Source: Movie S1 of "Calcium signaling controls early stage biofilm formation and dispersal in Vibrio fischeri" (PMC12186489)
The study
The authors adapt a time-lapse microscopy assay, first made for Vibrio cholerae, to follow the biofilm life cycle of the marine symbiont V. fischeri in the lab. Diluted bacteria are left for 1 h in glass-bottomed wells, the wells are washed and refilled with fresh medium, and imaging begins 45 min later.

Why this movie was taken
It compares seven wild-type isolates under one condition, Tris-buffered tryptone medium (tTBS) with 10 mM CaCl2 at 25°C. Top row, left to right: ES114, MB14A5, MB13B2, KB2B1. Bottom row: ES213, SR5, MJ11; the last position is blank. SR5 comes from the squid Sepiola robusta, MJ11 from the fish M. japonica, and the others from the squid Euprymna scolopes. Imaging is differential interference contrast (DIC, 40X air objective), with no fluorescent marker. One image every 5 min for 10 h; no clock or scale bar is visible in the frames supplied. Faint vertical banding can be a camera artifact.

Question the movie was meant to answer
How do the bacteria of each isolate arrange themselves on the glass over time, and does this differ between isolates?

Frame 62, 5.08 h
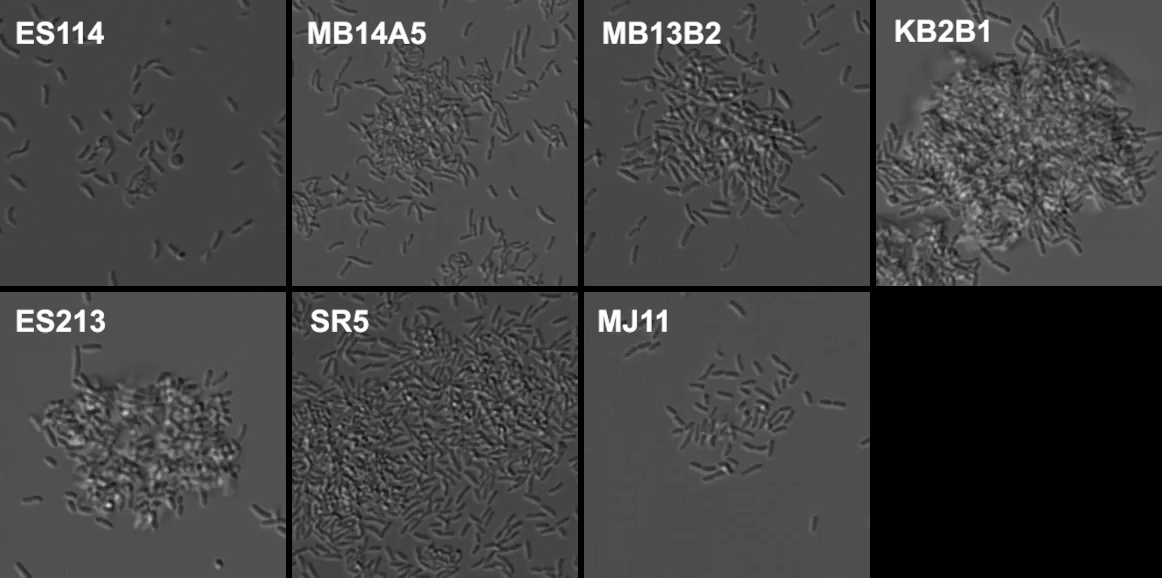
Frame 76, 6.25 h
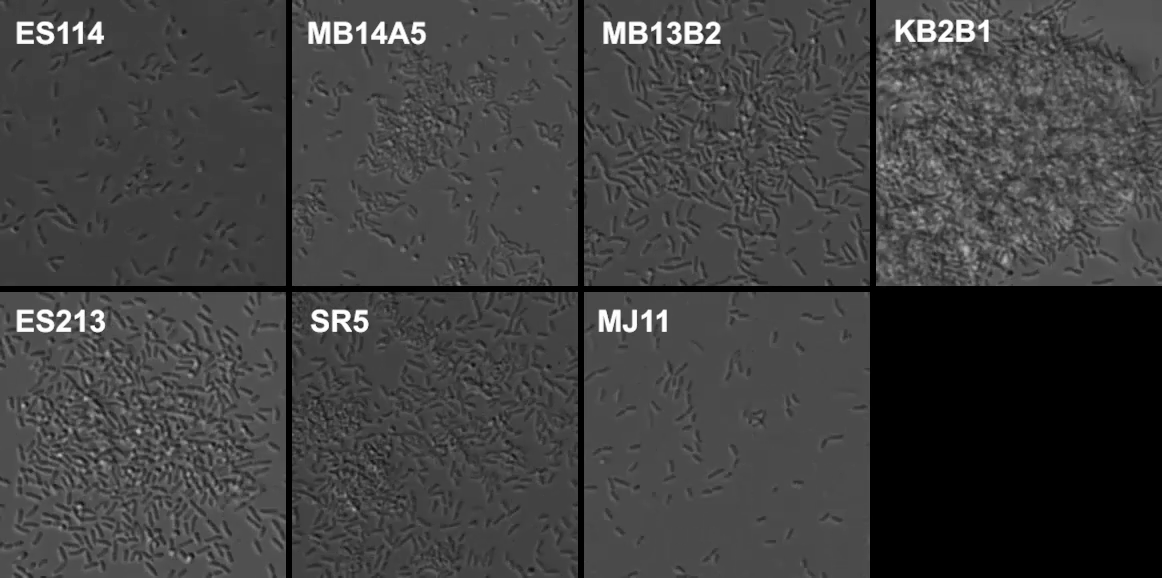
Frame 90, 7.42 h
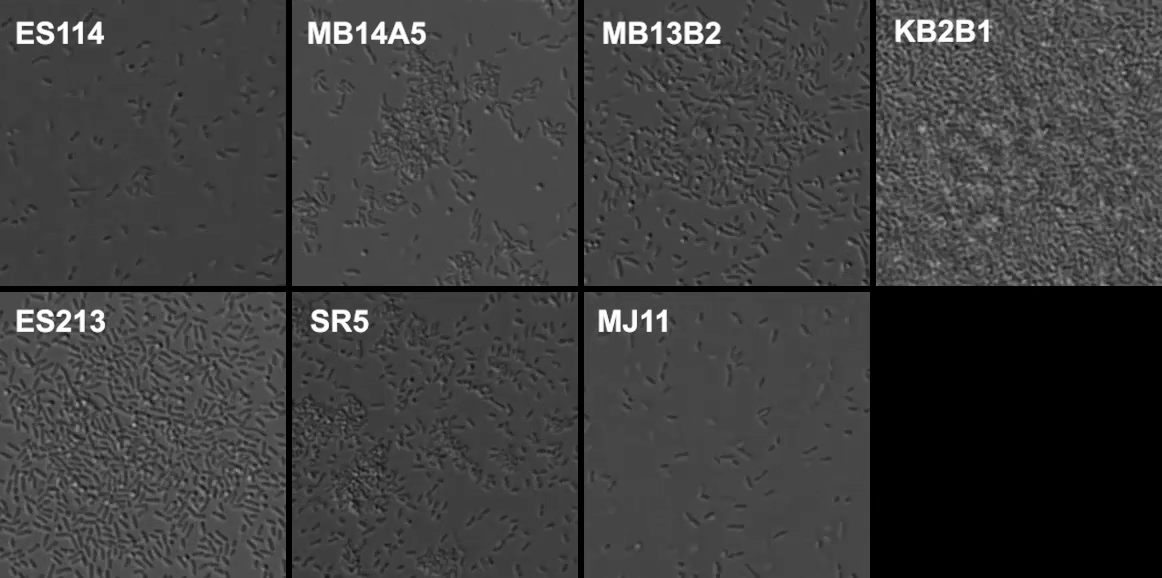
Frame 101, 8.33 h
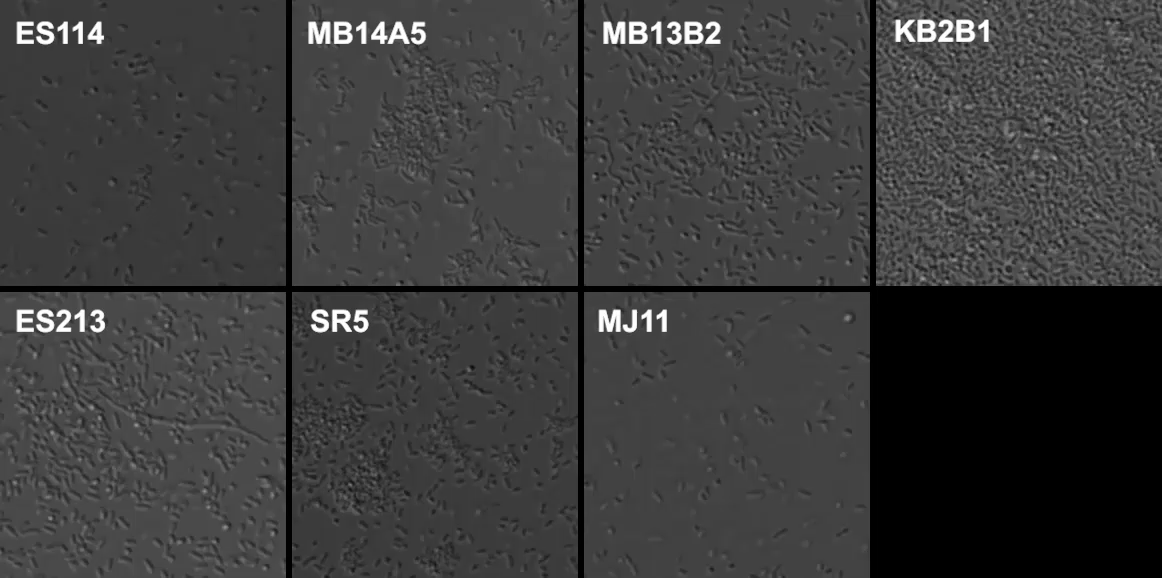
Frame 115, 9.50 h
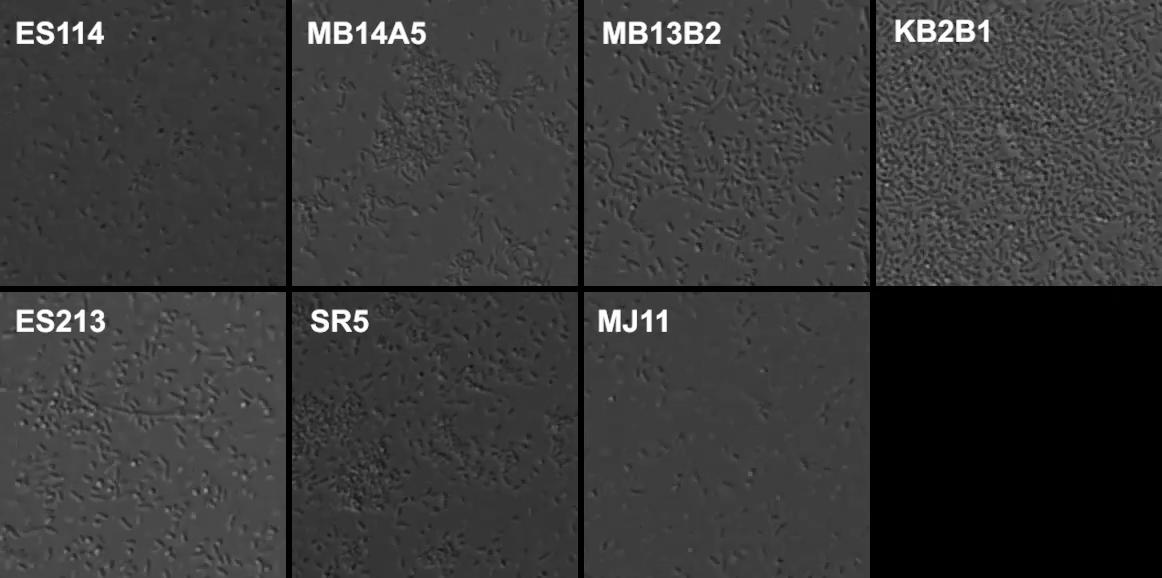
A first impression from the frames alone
A piled colony spreads into a monolayer before it leaves the glass. Seen: ES213 is compact at 5.08 h, spreads over about twice the area by 6.25 h with rods becoming resolvable, stays evenly spaced until about 7.8 h, then opens quickly. KB2B1 flattens by about 7.4-7.7 h and largely stays. Inference: bonds between cells and bonds to the glass may be released separately, and compression stored during growth could push the colony outward once cell-cell bonds fail. The long interval at near-even spacing in ES213 resembles a material that becomes fluid while still wetting the surface. Loss of upper layers by swimming, with resettlement at the edge, could give a similar picture.

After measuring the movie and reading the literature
Dispersing colony flattens without sliding outward
In one filmed field, a piled colony of the squid symbiont Vibrio fischeri turns into a flat carpet about an hour and a half before that carpet leaves the glass, and the parts that can be followed do not move outward fast enough for the colony to be spreading as a sheet.

What cannot be tested comes first. Nothing is labelled, there is one plane, and no non-motile or EGTA-treated ES213 was filmed. The source of new cells and any bond mechanism are therefore inferred.

The observation holds for the one ES213 colony shown. It is piled at 5.08 h and loses its relief over the next two hours, cover then holds at 0.83 of the panel from 6.9 to 7.6 h, and most of the loss takes about 40 min, at all distances together. The doubling of area is real but ordinary: x1.91 with the label rows excluded, against x1.95 predicted from earlier growth.

A colony pushed out by stored compression should move outward fastest as it flattens. Instead, outward motion at the rim falls from 1.17 px per frame in growth to 0.61 at frames 62-65, and from frame 66 on 2,065 of 2,232 matched windows are static over 5 min, with 56 moving outward and 35 inward. An imposed expansion was recovered under heavy cell exchange, and mirrored frames gave no static windows.

Three results limit this. Halo windows do drift outward over 20 min (39 outward, 17 inward of 88), at 0.19-0.45 px per frame, where a sheet needs about 3.2. At frames 62-65, 365 of 977 windows cannot be matched, so fast movement could be missed, and a wider search raises mean outward motion to 1.19 px. Inside the old footprint few windows match for 20 min, so long-lived pinned cells are not shown.

New cells cover near glass before far glass and one clump appears beside the edge. I infer that cohesion fails first, cells come down nearby, and settlers from the medium complete the carpet before it is released. Division in place may contribute much of the area.

KB2B1 also flattens, but it cannot be tracked through it, and Fig. 1 shows it piled within a lawn at 7 h. One ES114 field at 40 mM calcium gains a halo without flattening by the end; fields at 10 and 20 mM do not keep one. A general rule about tall colonies is not established.

The paper pictures these stages in Fig. 1 but describes only later dispersal. The nearest opened work, PMC11627390, reports staged and incomplete V. cholerae dispersal with inward compression. What remains is a flat intermediate stage in ES213 with little outward motion, from one colony. Sparse labelling with z-stacks would test it.

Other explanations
1. Stored compression or sheet-like spreading (about 10% as main cause). For: 95 outward against 54 inward windows at frames 62-65; slow halo drift of 0.19-0.45 px per frame. Against: outward motion falls from 1.17 px per frame in growth to 0.61 at frames 62-65 and 0.05-0.31 later, where a sheet needs 1.8-3.2.
2. Growth and division with daughters staying on the glass (about 15%). For: the area gain equals the extrapolated growth rate. Against: growth before frame 60 moved cells outward, and here that motion nearly stops; growth alone does not explain lost relief or a clump appearing in 5 min.
3. Settling from the medium alone (about 10% for frames 62-70; likely the main source of the far field later). For: Fig. 1 shows 91-um-wide fields covered by 7-8 h and KB2B1 still piled inside a lawn at 7 h. Against: near rings fill first.
4. Fluid rearrangement faster than 5 min (about 10%). For: unmatched windows and low correlation at frames 62-72. Against: 2,065 of 2,232 matched windows static afterwards.
5. Artefact (focus, drift, splice, video compression): unlikely. No repeat or jump, Perfect Focus used, isolated rods sharp and in place, same method sees motion during growth, and mirrored frames give 0 static windows.

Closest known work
Nearest: PMC11627390 (opened at passages). V. cholerae dispersal at single-cell resolution begins at the periphery, about 25% of cells never leave, the rest compresses inward and some regions move outward. Same: staged, incomplete dispersal with a retained fraction. Different: inward compression, and no surrounding carpet in the passages read.
PMC7768729 (opened at passages): signalling, matrix digestion, then motility act in sequence in V. cholerae dispersal. Same: steps. Different: no flat stage in the passages read.
PMC11695861 (opened at passages): cell-matrix attraction turns to repulsion with age and groups of cells leave. Same: cohesion is lost, exit in clumps. Different: mechanism not testable here.
PMC5383330, PMC8445170 (not opened, search text only): synchronized dispersal of Neisseria meningitidis microcolonies. PMC10102183 (not opened): V. cholerae adhesins.
Left as new: a flat, glass-bound stage between piled colony and release in V. fischeri ES213, with tracked outward motion falling as relief is lost. Searches found no matching description.

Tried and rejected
Area gain as evidence of a push: rejected, it equals prior growth. Sheet expansion by tracking with synthetic and mirrored controls: not supported. My own first wording, a pinned carpet: withdrawn, because halo windows drift outward over 10-20 min and few windows match that long. Tracing new margin windows back one frame: inconclusive. Long-lag persistence of the base: near chance. ES114 at 20 mM Ca as a flattening example: no lasting halo, nearest ring peaks at 0.37. KB2B1 as a second tracked case: only 673 of 1,500 windows match during flattening. ES114 at 40 mM Ca: 680 of 746 matched windows static at frames 109-114 but mean outward 0.31 px, and no flattening by the end. Splices or repeats: none. Individual cells were not tracked or counted.

